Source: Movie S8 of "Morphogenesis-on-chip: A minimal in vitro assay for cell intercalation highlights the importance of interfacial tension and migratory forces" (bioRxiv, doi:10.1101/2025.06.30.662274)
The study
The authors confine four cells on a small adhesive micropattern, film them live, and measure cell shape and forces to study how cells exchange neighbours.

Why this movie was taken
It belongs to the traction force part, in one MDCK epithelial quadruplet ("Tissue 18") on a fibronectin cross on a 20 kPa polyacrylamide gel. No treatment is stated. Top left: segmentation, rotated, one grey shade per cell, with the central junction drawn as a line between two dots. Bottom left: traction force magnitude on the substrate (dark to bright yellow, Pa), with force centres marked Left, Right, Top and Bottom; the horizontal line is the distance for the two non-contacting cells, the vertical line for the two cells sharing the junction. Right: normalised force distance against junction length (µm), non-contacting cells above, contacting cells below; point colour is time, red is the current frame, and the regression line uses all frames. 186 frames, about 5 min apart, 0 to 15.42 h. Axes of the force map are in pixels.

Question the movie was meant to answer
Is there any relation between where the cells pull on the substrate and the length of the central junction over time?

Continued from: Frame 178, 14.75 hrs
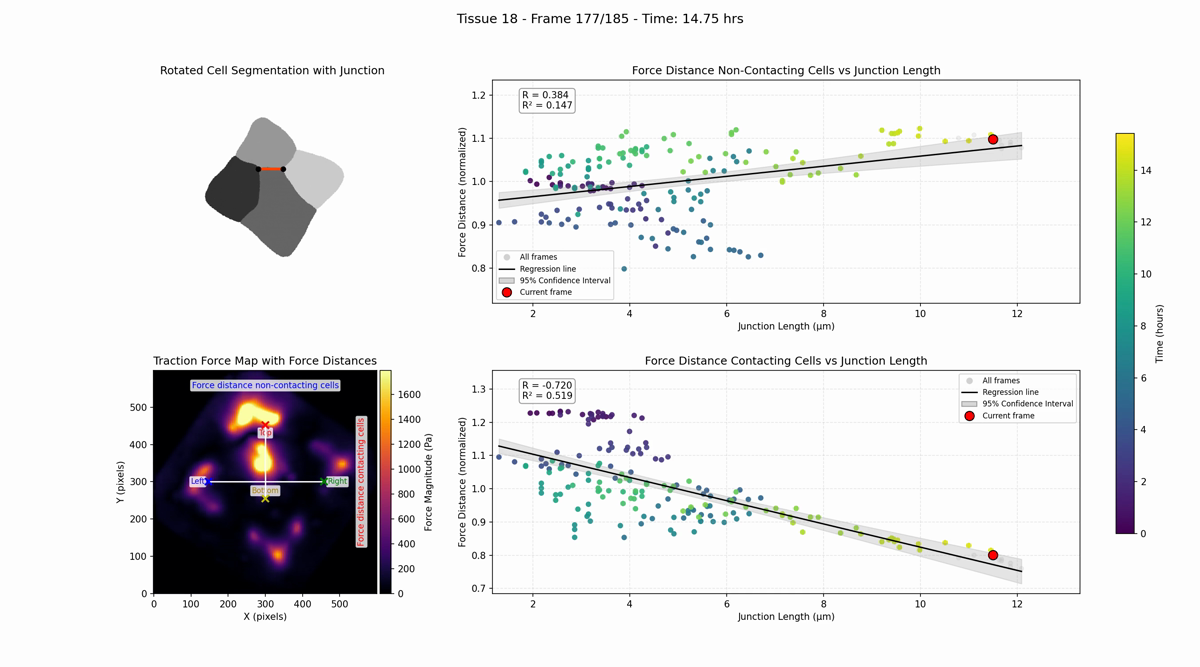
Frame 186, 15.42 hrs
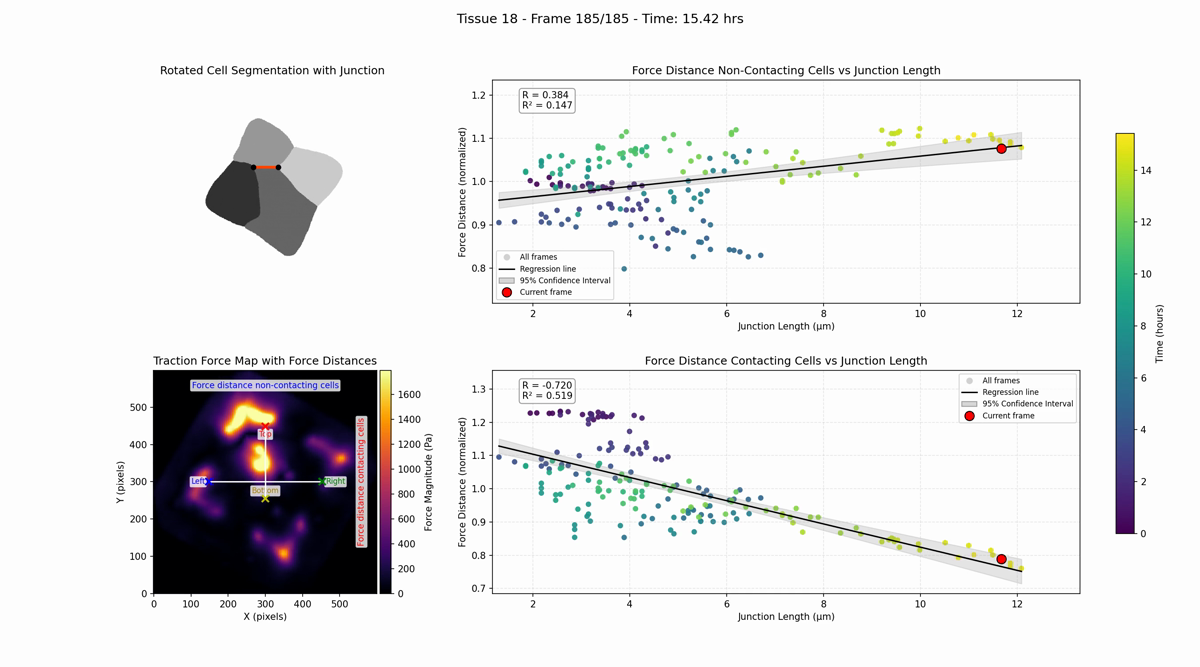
The top and bottom cells stop extending their contact and hold it near its greatest length, so the movie ends with the original neighbours kept and no T1 transition. Their junction peaks near 12 µm around 14.9 h, dips to 10.8 µm at 15.17 h and recovers to 11.7 µm, probably because junction growth and tension now nearly balance. The cells largely keep their grip, although the vertex hotspot narrows slightly.

The contacting distance reaches about 0.76 at the longest junction and ends near 0.79; the non-contacting one slips from 1.10 to 1.08, with a slight counterclockwise swing perhaps contributing.

Overall, the contacting pair shows the stronger relation (R = −0.72) and the non-contacting pair a weak one (R = 0.38). But below about 5 µm the contacting distance spans 0.85–1.23, and the longest junctions all come late. Slow adhesion remodelling, tilt and the division of traction between cells could therefore produce part of the correlation, and it does not establish that force position controls junction length.

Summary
Four MDCK cells grip the gel mainly at the outer edges of the quartet and presumably transmit actomyosin tension through their shared contacts. A junction between the top and bottom cells separates the left and right cells. For about 12 hours the quartet lingered near a four-way vertex. The junction fluctuated below about 7 µm, nearly vanished at 3.83 h (1.3 µm) and shortened again around 8.25–9.2 h (about 2 µm, where some cell outlines are reused), yet no neighbour exchange occurred. After about 12.5 h it lengthened to about 12 µm near 14.9 h and ended at 11.7 µm.

The cells also changed their grip and territory. Strong traction appeared beside the vertex from about 2.2 h and persisted, while the top cell's outer traction strengthened and the bottom cell's mostly weakened. The bottom cell's footprint grew by about three quarters as the left cell's shrank by about 40%. The contacting pair's force distance fell from about 1.23 to 0.79: over the whole movie mainly because the bottom cell's force centre moved inward, although the top cell's centre supplied most of the fall by 3.75 h.

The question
Partly. The contacting pair shows a clear inverse relation (R = −0.72) and the non-contacting pair a weak positive one (R = 0.38). The contacting relation is tight after 12.5 h (R ≈ −0.97; 15.42 h shows the long-junction end), but only about −0.5 before that, and it reverses between 5 and 8 h. At 2.6 µm the distance is 1.23 at 0.00 h but 0.98 at 8.75 h. Time alone predicts the contacting distance better (R ≈ −0.81) than junction length does. The early fall, by 3.75 h, reflects real new traction at the vertex. The late one is mostly division of traction: shifting the cell borders over the 12.42 h pattern reproduces it, whereas the new traction with old borders does not. Junction tilt adds further changes, as at 2.17 and 6.08 h. One tissue cannot show whether force position drives junction length.

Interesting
1. Traction beside the vertex moves with it, from near the right cell (4.58 h) toward the top cell (8.25 h onward). The cells may build adhesions that follow or hold the vertex. The association is clear; the mechanism is a guess. Imaging paxillin, myosin and E-cadherin with traction vectors, then locally inhibiting contractility, would test it.

2. The quartet repeatedly approaches a four-way vertex without exchanging neighbours. A barrier, such as resistance to forming the new junction, could explain this, though chance could too; in vivo, transiently stable fourfold vertices often hinder exchanges [PMC11500814]. I am confident of the retained neighbours but not of a barrier. Many quartets, junction ablation and optogenetic RhoA activation would test it.

3. The cells trade territory. The left cell begins largest and the right smallest; footprints become more similar by 8.25 h, then diverge again, with the bottom cell largest from 11.75 h and the top cell smallest at the end. The total stays nearly constant, so one cell's gain is largely its neighbours' loss. Volume exchange is not implied: changes in height or spreading could suffice. I am sure of the area trend, unsure of its cause or whether it lengthens the junction. Three-dimensional membrane imaging with volume measurements would separate these explanations.

